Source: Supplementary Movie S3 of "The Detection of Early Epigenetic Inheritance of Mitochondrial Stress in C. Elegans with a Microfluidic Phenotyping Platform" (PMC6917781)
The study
The authors built a passive microfluidic chip to culture C. elegans mothers from the L4 larval stage, then trap and image their embryos and L1 progeny. They use it, with a mitochondrial stress reporter strain (hsp-6::gfp) and doxycycline, to ask about effects passing from mother to progeny.

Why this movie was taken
It documents one fluid-handling step just after L4 larvae are loaded into a chamber, when S-medium is injected from the media inlet towards the media outlet (protocol rate 104 nL/s). Greyscale transmitted light, no fluorescent marker; described as real-time, but no clock or frame interval is given. One panel shows one culture chamber (stated as 1540 × 2385 × 80 µm) with a row of constriction filters at each short end: 10 µm wide on the inlet side, 24 µm on the serpentine/outlet side. Which end is which is not labelled. The strain in this clip is not stated (probably hsp-6::gfp). The printed bar reads 0.5 mm, but the stated chamber size implies about 0.25 mm.

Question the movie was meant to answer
How do animals of different sizes, in the chamber and near its filters, behave during this flow step?

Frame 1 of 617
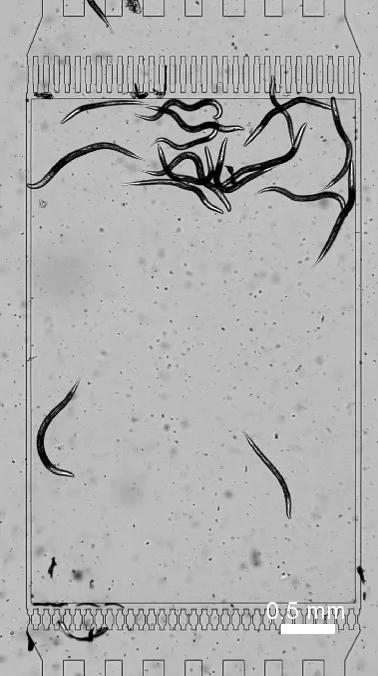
The system is a group of *C. elegans* larvae in a liquid-filled chamber. Each larva is a flexible tube: an elastic cuticle encloses a pressurised body, and dorsal and ventral muscles contracting in alternation bend it for swimming. The intestine, full of light-scattering granules, makes the trunk dark, while the head and tapered tail stay paler. Flow drags on the whole body, so medium should carry larvae toward the outlet filter, where body diameter, flexibility and their own thrust decide whether they are held or slip through. The step tests whether that filter keeps L4 mothers-to-be while releasing smaller larvae.

The two filters differ: the lower one has hourglass gaps about half as wide as the straight upper ones, which fits 10 µm on the inlet side and 24 µm on the serpentine/outlet side, so the upper end is very probably the outlet. In the companion loading movie larvae enter through this upper filter and gather against the lower one. The crowd now at the upper filter was therefore probably pushed or swam back before this clip begins.

The population is already mixed in size. The stoutest larvae are roughly 600–650 µm long, which fits L4, whereas slimmer ones are about 400–500 µm, probably younger. Most are tangled near the upper filter, and one slim larva has an end inside a gap; one stout and one slimmer animal lie free in the lower half. A small curved animal sits within or beyond the lower filter. Their C- and S-shaped postures fit live, swimming animals, though movement is not yet shown.

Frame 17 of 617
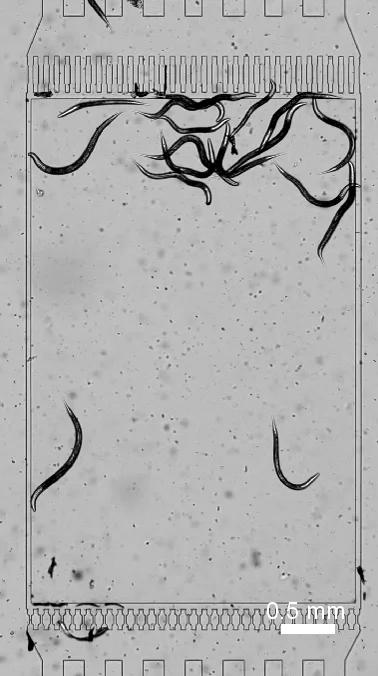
The freely suspended larvae are now clearly swimming: their dorsal and ventral muscles contract alternately, throwing the whole body into opposite C-bends. The larva near the left wall completes a full bend cycle about every six frames, and at first it swims roughly 130 µm away from the upper filter. That progress stops in the last few frames, when suspended specks, motionless until then, begin to drift toward the upper filter.

The tangled larvae behave differently. Several trunks barely change through most of the interval, while some exposed ends bend, probably because neighbours obstruct them or they have paused. Late on, several larvae by the upper filter shift closer to it together, and a debris clump among them moves the same way. Shared displacement of living and passive material, along with the drifting specks, shows that medium has started to flow toward that filter.

The slim larva backs out slightly but keeps one end at its gap. The curved animal at the lower filter stays unchanged, so it may be stuck, dead or an empty cuticle.

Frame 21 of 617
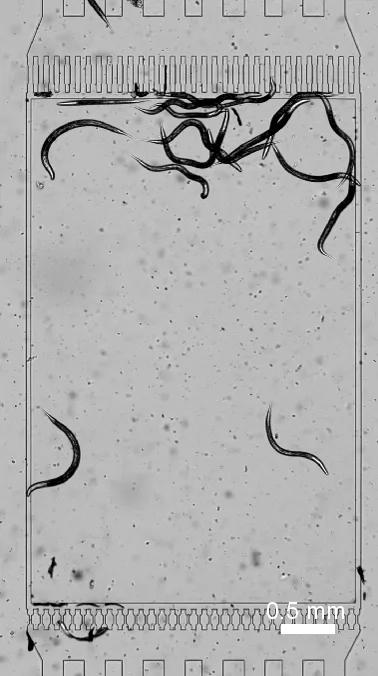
Medium now pushes the uppermost larvae against the filter, because passive and living material shift the same way. The debris clump moves roughly 100 µm toward the gaps, several neighbouring larvae close in on the filter, and the slim larva at the left settles flat along it. The larva with one end in a gap stays anchored there while its trunk swings round to lie along the filter. Lying broadside, a larva spans many gaps and cannot enter any of them, so posture as well as diameter probably determines who is held.

The free lower larvae keep thrashing. The larger reverses its bend and returns within about four frames and holds its position, while the smaller unrolls from a hook into an S and shifts about 90 µm toward the upper filter, so drag there is still modest. The deeper tangle barely moves, probably held by contact between bodies. Suspended specks drift steadily at roughly 10–15 µm per frame, so this is a sustained, gentle stream rather than one brief pulse.

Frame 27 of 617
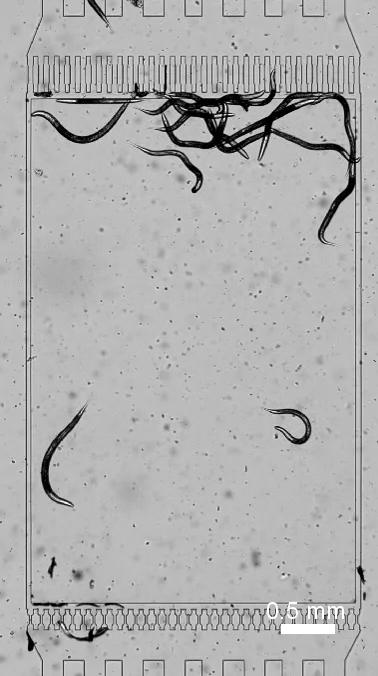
The larvae near the filter are now being pressed and tightened against it by what is probably continuing flow, and the gaps hold them back. The passive debris clump reaches the larvae lining the filter and then stops, apparently caught on their bodies. In the tangle, a looped trunk flattens toward the gaps. Near the right wall, a larva's slack trunk lifts about 150 µm while both ends stay snagged among neighbours, as expected of a flexible body under drag. This tangle, barely moving before, is now giving way.

The larva anchored in a gap advances its tip roughly 40 µm deeper, although its trunk still lies broadside. The tapered end fits; whether the thicker trunk can follow is untested. Its own thrust could contribute.

The upper-left larva reverses its bend as it reaches the filter, so muscle and flow act together. The lower swimmers drift little. One flips its C-bend between consecutive frames; *C. elegans* typically thrashes at 1.5–2 Hz, so frames are probably tenths of a second apart.

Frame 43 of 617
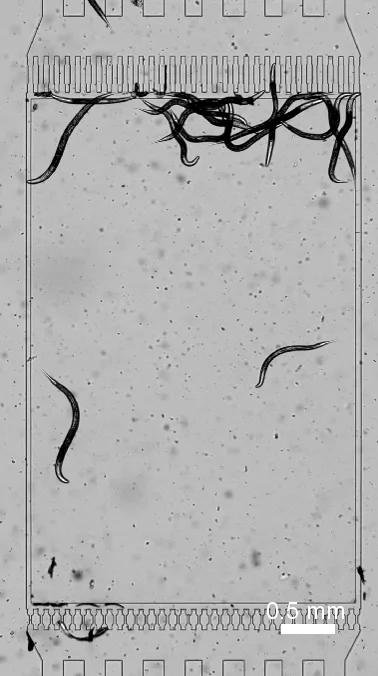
Flow now carries even the free swimmers toward the upper filter. A suspended speck near the left wall drifts about 300 µm that way, fairly steadily. With no muscles to explain that, it confirms that medium runs toward the wider-gapped, outlet end. The smaller lower larva travels a similar distance while still reversing its bends, so swimming does not hold it against the stream. The larger one moves about half as far, probably because its own thrust or the nearby wall slows it.

At the filter, the anchored larva's trunk turns from broadside toward alignment with its gap. Its tip advances roughly 30 µm early on, then stalls within the constriction, probably as the wider trunk meets the sides. The hanging larva at the right wall is drawn up nearly 300 µm into a tighter tangle, and the central slim larva joins the crowd. The upper-left larva keeps thrashing at the filter. None is seen passing through.

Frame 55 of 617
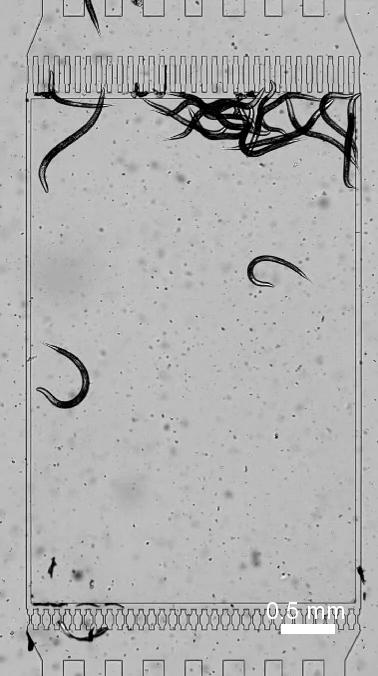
Entry into the filter proves reversible. The larva anchored in a gap bends its trunk and, over a couple of frames midway through, its tip retreats about 80 µm toward the chamber. Flow toward this filter should push it in, so it probably levered or reversed itself out, although shifting neighbours may have tugged it. Meanwhile, the slim larva lying along the filter at the left turns one tapered end about 100 µm into a gap while the rest of its trunk stays broadside. The stouter larva beside it keeps thrashing and ends with only a tip at a gap.

The tangle is also mobile: near the right wall a larva frees one end, swings it toward the wall and joins its neighbours there.

Both free swimmers still reverse their bends every few frames but are carried closer to the filter, the smaller by roughly 400 µm and the larger by about 250 µm. Still no larva is seen passing completely through.

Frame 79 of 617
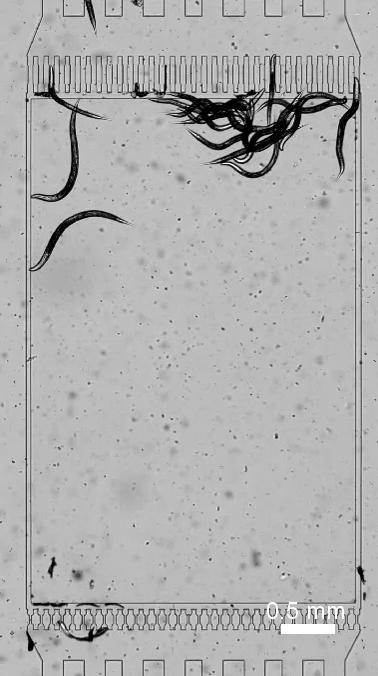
Alignment now lets a larva get its trunk into the filter, not just its tip. In the same gap from which the anchored larva had just backed, a pale, blunt end, probably that larva's head, advances roughly 120 µm; the dark intestinal trunk then follows, until the straightened body spans the gap's length with its rear still in the chamber. Its trunk must be slim or compressible enough to fit; flow and its own thrust could both drive it. At the right wall another larva works a blunt end about 80 µm into the corner gap, tail trailing.

The stream is now strong: some suspended specks cross the chamber at about 55 µm per frame. Both former free swimmers continue reversing their bends, but drag wins. The smaller travels about 550 µm in the first half and snags tail-first in the tangle, its paler head still swinging on the upstream side. The larger, also head-upstream, is carried roughly 700 µm and now nears the larvae at the left. Swimming against the stream therefore slows neither enough to hold position. No complete passage is seen.

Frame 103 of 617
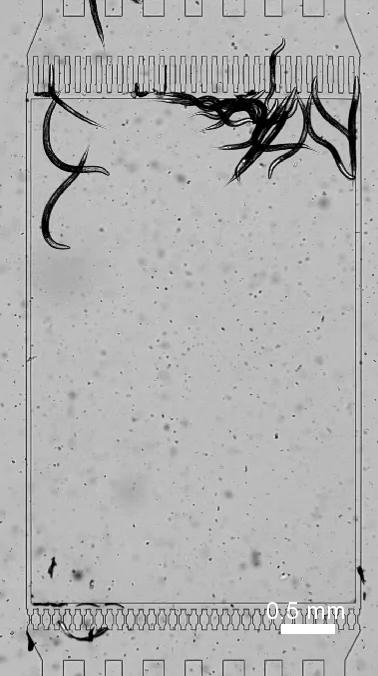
A slim larva is now crossing the filter head-first, showing that these gaps admit at least its head and much of its trunk. Its head emerges on the far side early on, then bends and straightens as it creeps roughly 80 µm further. Active bending suggests its muscles contribute to the crossing; the rear is still within or below the filter, so passage is incomplete. What is visible is roughly 320 µm, which fits a younger larva better than an L4.

Flow has slackened: suspended specks that crossed the chamber at about 55 µm per frame now drift at roughly 20, still toward the upper filter. The larger swimmer near the left wall closes only about 190 µm more, then beats in place and begins to edge back. Its thrust now roughly matches the drag. A larva beyond the upper filter also shifts about 50 µm back toward the chamber, against this flow, so it is probably swimming.

Near the right wall, a larva loops and swings its head away from the filter, while its tail stays close to the gaps. Several larvae now point upstream, which could be rheotaxis, but snagged tails would passively give the same orientation. The corner larva straightens without going deeper.

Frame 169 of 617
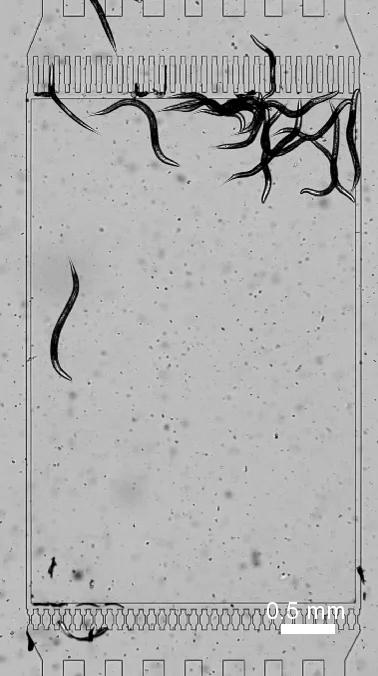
With flow easing, thrust now exceeds drag, and larvae can leave the filter under their own power. The larger swimmer travels head-first about 550 µm back into the chamber at a fairly steady pace, alternating C- and S-bends. It does so against the stream: suspended specks still drift toward the upper filter throughout, slowing from about 20 to about 5 µm per frame, so backflow does not help it. The stouter left larva draws its tail away from the filter and swims roughly 350 µm along it toward the crowd, while the slim larva beside it stays put.

In the crowd, bodies fan out and swing their heads into open medium, but contact still holds most together. One pale head pushes about 100 µm into a gap and then withdraws, so entry can be active, reversible probing.

The crossing larva sweeps its head from side to side and gains perhaps 50–80 µm. Its rear bends into the crowd at the gap entrance, so its earlier visible 320 µm is only a minimum length. It has not fully passed.

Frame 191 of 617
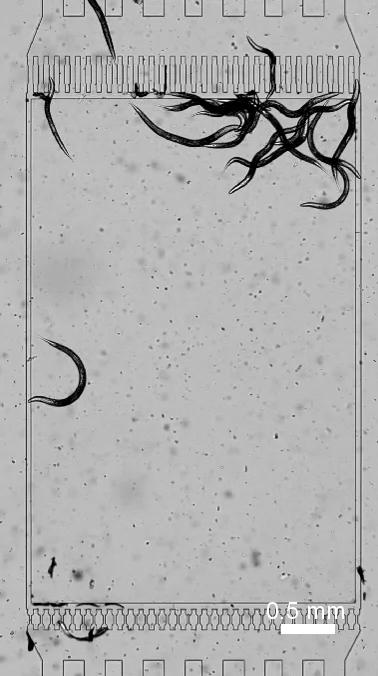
The larvae are now largely powering their own movement, against a weak residual stream. Suspended specks still creep toward the upper filter at roughly 3–6 µm per frame, while the free swimmer travels another 250 µm or so head-first the other way, about 12 µm per frame. Its thrust therefore clearly exceeds the remaining drag. Its head ends against the left wall, with its body in a deep C-bend.

The stouter larva alternates arched and U-shaped bends and pushes about 200 µm further, its head now among the crowd. Larvae at the crowd's margin sweep their heads through open medium, while its dense core hardly changes, so contact probably still restrains those bodies.

Both filter occupants show that slackened flow does not complete a passage. The crossing larva makes no clear net progress, its rear still on the chamber side. The slim left larva's inserted end retreats roughly 60 µm as its free end swings into the chamber. Since the remaining flow points into the gap, this is probably active withdrawal.

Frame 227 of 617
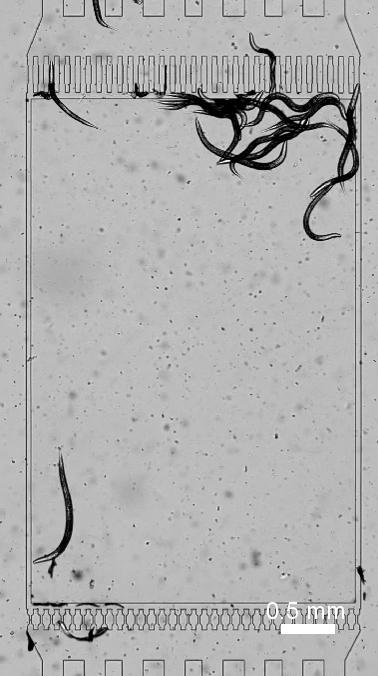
With drag now weak, the larvae move mainly under their own muscle power. The free swimmer travels about 650 µm head-first along the left wall at a steady pace, roughly 18 µm per frame, repeatedly passing through S-shapes and opposite C-bends. Suspended specks drift the opposite way at only 2–4 µm per frame, so it is swimming upstream. Its head nears the narrow-gapped inlet filter, untested so far. One side wall may steer it, since swimming nematodes often follow surfaces, but its heading could equally be chance.

The tangle looks increasingly like a loose trap. The stouter larva threads beneath its neighbours, its tail following by about 300 µm until it is curled among them. Near the right wall, another larva draws its tail clear midway, then drifts against a neighbour again after gaining about 150 µm. The dense core hardly changes.

At the left, the slim larva re-enters its gap by roughly 75 µm, reversing its earlier retreat; active probing is likely, though the weak flow could help. The crossing larva remains stalled. Beyond the filter, another larva withdraws about 130 µm from it, probably swimming.

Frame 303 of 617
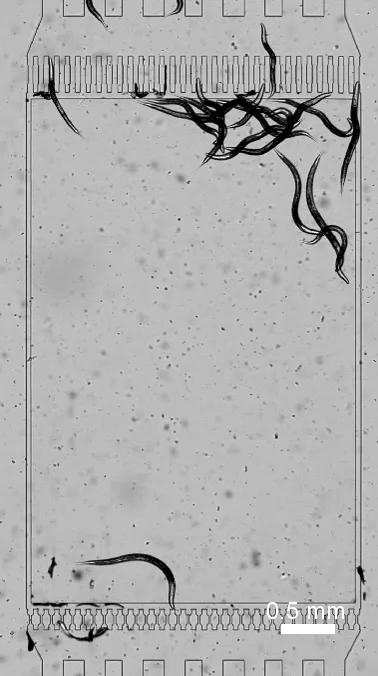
The larvae's own undulation is now loosening the trap that flow built. Near the right wall, two larvae work their pale, blunt heads into open medium and draw their tails out of the tangle late in the interval. They join a third already outside, whose head ends about 200 µm farther from the filter. All three point away from the tangle, and suspended specks still creep toward it at 1–2 µm per frame, so no backflow carries them out. The dense core stays bound by contact.

The large free swimmer stops following the left wall and turns across the chamber, its head moving roughly 650 µm along the lower filter. Its head reaches that filter twice without visibly entering. An L4 trunk is too wide for 10 µm inlet gaps, but brief contact is a weak test.

At the upper filter, a probable head from the crowd enters a gap by about 50 µm and stays, fitting active probing under very little flow. The left slim larva swings in place, and the crossing larva straightens with little clear progress.

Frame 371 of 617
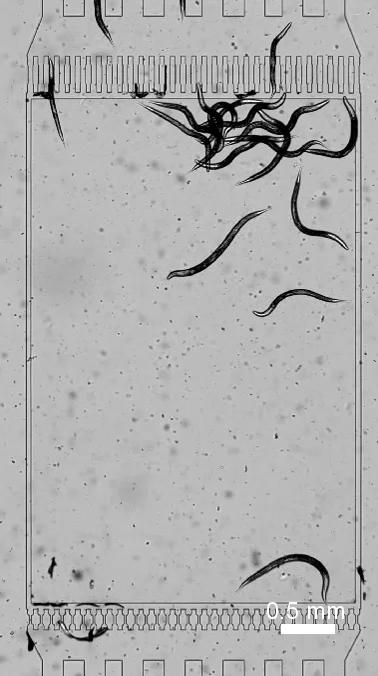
With the medium almost still, muscle-driven swimming disperses the three larvae that left the tangle. Two throw their bodies into deep loops and come out heading a new way, one beside a neighbour and one beside the right wall. These resemble the omega turns *C. elegans* uses to reorient, perhaps triggered by contact. The first then travels about 500–600 µm across the chamber, while the third stays nearer its tangled neighbours. Suspended specks creep toward the upper filter at only about 1 µm per frame, too slow to explain these diverging paths.

The dense core is no longer static: bodies coil and slide past one another, so contact restrains them less than before. The corner larva withdraws its pale head from its gap and bends into a C, another reversible entry.

The crossing larva's rear now lies just inside its gap, its tail tip at the entrance, a slight advance, but it has not cleared it.

The large swimmer follows the lower filter for another 700 µm or so, touching it repeatedly without entering. That strengthens the case that its gaps exclude L4-sized animals, though nothing is pushing it in.

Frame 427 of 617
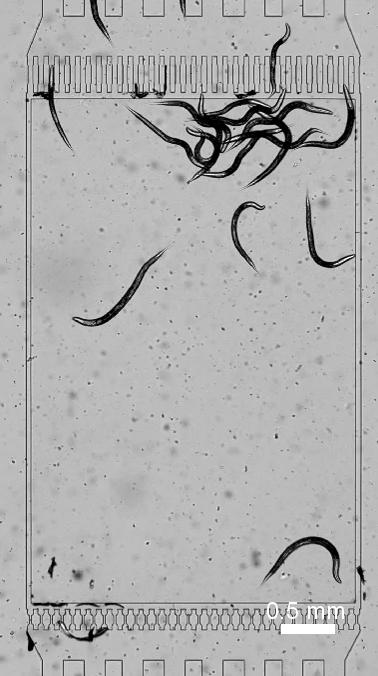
Self-powered swimming still dominates, and it now takes larvae both away from the tangle and back toward it while the specks hold still. The larva leading the dispersal keeps its heading and swims about 500 µm head-first across the chamber. A slimmer one bends its head toward the upper filter, brushes past the leader's tail and climbs roughly 500 µm toward the crowd. It turns before any visible contact, so touch need not have triggered this turn. The third beats its head against the right wall with little progress, so a wall can stall as well as guide.

The large swimmer stays in the lower corner. It curls into a closed loop, head near tail, then uncurls with its head back at the filter, again without entering. Deep looping alone therefore does not prove an omega turn, which weakens my earlier reading.

In the tangle, one larva coils into a ring, and the corner larva re-enters its gap by about 50 µm. The crossing larva swings its head without clear progress.

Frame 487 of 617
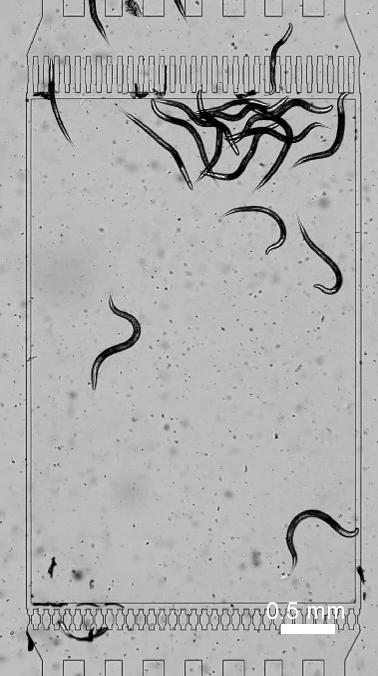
Swimming now mostly redirects the loose larvae rather than carrying them far. The leader stops crossing the chamber, throws deep bends to opposite sides, and emerges with its head toward the lower filter, so here looping does accompany a real turn. The slimmer larva coils and uncoils repeatedly instead of continuing its climb. It ends with its head away from the crowd, having gained almost no ground, so this larva's coiling yields little thrust. The third slips only about 125 µm down the right wall.

The large swimmer lifts its head off the lower filter midway and works it roughly 250 µm up the side wall, so its stay there was not entrapment.

In the tangle, the ring-shaped larva uncoils and pushes its head to the upper filter's edge. Late on, the corner larva withdraws its tip and frees its tail, again reversing its entry. The crossing larva stays stalled. Chamber specks hold still, so muscle, not flow, explains these changes.

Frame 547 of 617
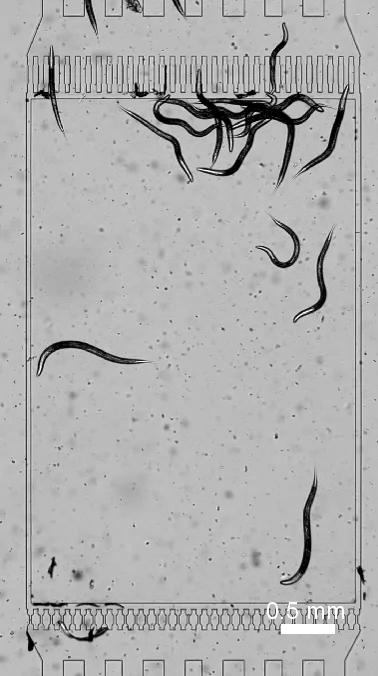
Muscle-driven turning dominates until the last few frames, when medium starts to push again. The left slim larva shifts about 50 µm into its gap, a blunt end from the crowd pushes further into another, and the tangle flattens against the filter. Suspended specks, almost motionless before, begin drifting the same way at about the same moment, around frame 544, so renewed flow rather than pushing neighbours explains the shared shift; specks stuck to the glass do not move.

Before this, the large swimmer coils into a ring and uncoils with its tail pointing up the chamber and its head back near the lower filter, so here a closed loop does accompany reorientation. The leader thrashes toward the left wall. The slimmer larva keeps bending deeply with little net progress, its head coming close to the third larva.

The crossing larva stays stalled with its tail tip at the gap entrance. A pale curved end beside that entrance is probably a neighbour's bent head.

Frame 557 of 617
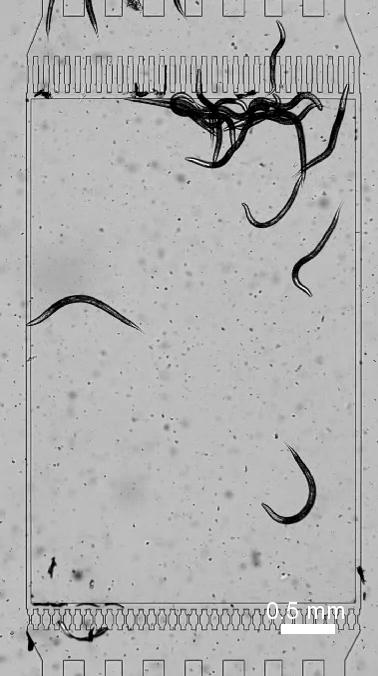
Renewed flow now carries a small larva completely through the upper filter, the first full passage in this movie. The slim larva at the left, about 430 µm long and already aligned with its gap, slides through nearly straight and clears the far side by the end. Alignment presents its narrow cross-section to the gap, so drag and perhaps its own thrust could drive it through, consistent with the wider outlet gaps.

The loose larvae show the same flow: although they keep bending, all four drift toward that filter, three by roughly 190–210 µm and the third larva by less. Suspended specks stream the same way at about 25–30 µm per frame, slightly faster than the swimmers, so thrashing with the head upstream slows the animals but does not hold them. The slimmer one is carried tail-first until its tail touches the tangle's fringe. In the crowd, a protruding larva folds back against the filter, and stouter bodies stay held. The crossing larva still does not clear its gap, probably because its rear is snagged.

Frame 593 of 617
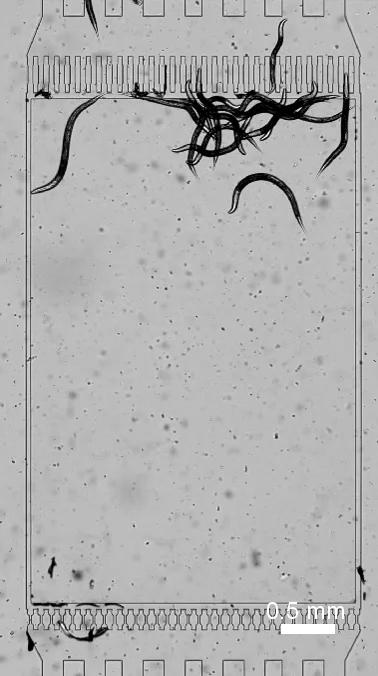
Medium flow now dominates over swimming and refills the trap at the upper filter. The large swimmer is carried about 1.3 mm up the chamber, gaining speed. Early on it coils into a ring, and it then keeps bending with its head mostly trailing upstream, yet it moves about as fast as the suspended specks (roughly 30–40 µm per frame), so its muscles barely resist the stream. The leader travels roughly 750 µm, reversing its bends, until its tail meets the filter while its head stays near the left wall. The slimmer larva and the third larva are drawn tail-first into the crowd, leaving only the large swimmer in open medium.

Retention still depends on size and posture. The corner larva straightens and its tip moves about 50 µm deeper, and several blunt ends from the crowd enter gaps, but no stout trunk passes. The crossing larva remains stalled despite the push, its tail tip apparently hooked at the gap mouth. The slim larva that passed leaves view downstream almost at once, as flow toward the outlet would carry it. The curved animal at the lower filter stays unchanged even under this flow, so it is probably stuck or dead.

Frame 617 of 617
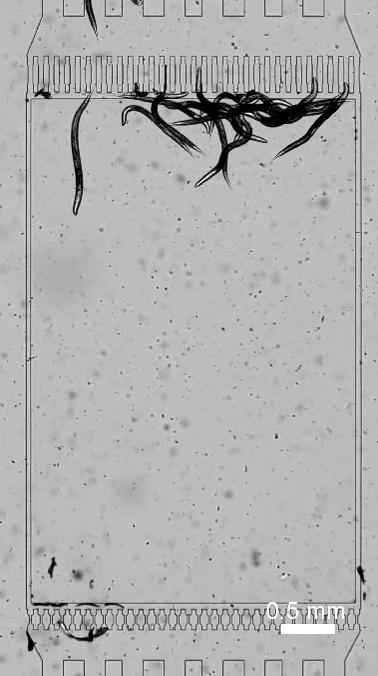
The push of medium completes a second passage: the larva long stalled in its gap slips free early in this interval, and its tail follows its head downstream and out of view. Its whole body is about 370–390 µm long, so both larvae that passed were slim and probably younger than L4. The anchor holding it was therefore temporary.

The stout larvae stay behind. The large swimmer is swept into the crowd almost at once. A long larva, possibly the same one, then thrashes leftward along the crowd's edge and hooks its head toward the filter. The leader swings its head upstream with its tail at a gap, while the core flattens against the filter. The corner larva still backs out by about 50 µm, probably levered by its bending or by neighbours.

Overall, flow gathers the animals, the gaps retain the L4-sized ones at this flow, and slim larvae pass once aligned and unsnagged, though some still remain.

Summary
*C. elegans* larvae are flexible, muscle-driven swimmers, so their position depends on the balance between thrust, medium drag and contact with filters or neighbours. Frames are untimed; the large swimmer completes a bend cycle about every six frames. Suspended specks report the flow, which always runs toward the upper filter, the wider-gapped outlet side. It starts near frame 13, reaches about 55 µm per frame around frames 55–77, then decays smoothly, to about 20 by frame 103, 3 by 220 and almost nothing by 440, without reversing. While it was strong it pressed larvae against the upper filter and carried both free swimmers there despite continued thrashing. As it faded, muscle dominated: the large swimmer travelled head-first, upstream, to the lower filter and later up the side wall, three larvae left the tangle, and others entered gaps and backed out. One slim larva stayed stalled in its gap. Flow returned near frame 544; by 593 it had swept most loose larvae back to the upper filter and carried the large swimmer 1.3 mm up the chamber. One slim larva passed completely by frame 557, and the stalled one slipped free soon after 593. The stout larvae were still held at frame 617.

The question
The movie answers it partly. Flow carried both slim and stout swimmers toward the upper filter although they kept bending (frames 43–79 and 547–593). At the filter, only two larvae were seen to pass completely, both slim (about 370–430 µm long and roughly four fifths as wide as the 640 µm swimmers; by frame 557 and between 593 and 617). No stout, L4-sized larva passed, though some inserted an end. This is not absolute exclusion: in the companion loading movie, L4-sized larvae thread the same filter head-first into the chamber, so retention probably depends on flow strength and direction, alignment and crowding as well as size. Slimness alone was not enough: broadside posture, tangling or a snagged rear delayed slim larvae, and some remained. The lower filter admitted no large animal (frames 227–427); nothing was pushing it in here, but in the loading movie larvae carried to that filter collect there. Stages, gap fit and pump rate were not measured directly, and the tangle hides individuals.

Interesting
Larvae entered gaps and backed out, both as flow faded (frames 169–427) and during stronger flow (frames 55, 617). This could be active exploration or escape from confinement. I am moderately confident that muscle contributes, because retreat runs against the stream, but neighbours may lever bodies out. Test: compare single live and paralysed larvae at controlled flow.

Larvae carried toward the filter often had their heads upstream and tails trailing (frames 79, 593), and those that left the tangle swam upstream against a weak residual flow (frames 169–303). This could be rheotaxis or passive alignment, since drag or a snagged tail could orient a body. My confidence in rheotaxis is low. Test: reverse the flow and compare wild-type, mechanosensory-mutant and immobilised larvae, tracking suspended beads.

Deep loops sometimes accompanied new headings (frames 371, 487, 547) but sometimes did not (frame 427). They may be omega-like turns, or coiling that only occasionally reorients the animal. I am fairly sure of the loops, not of their trigger. Test: timed tracking of isolated larvae with and without wall contact.

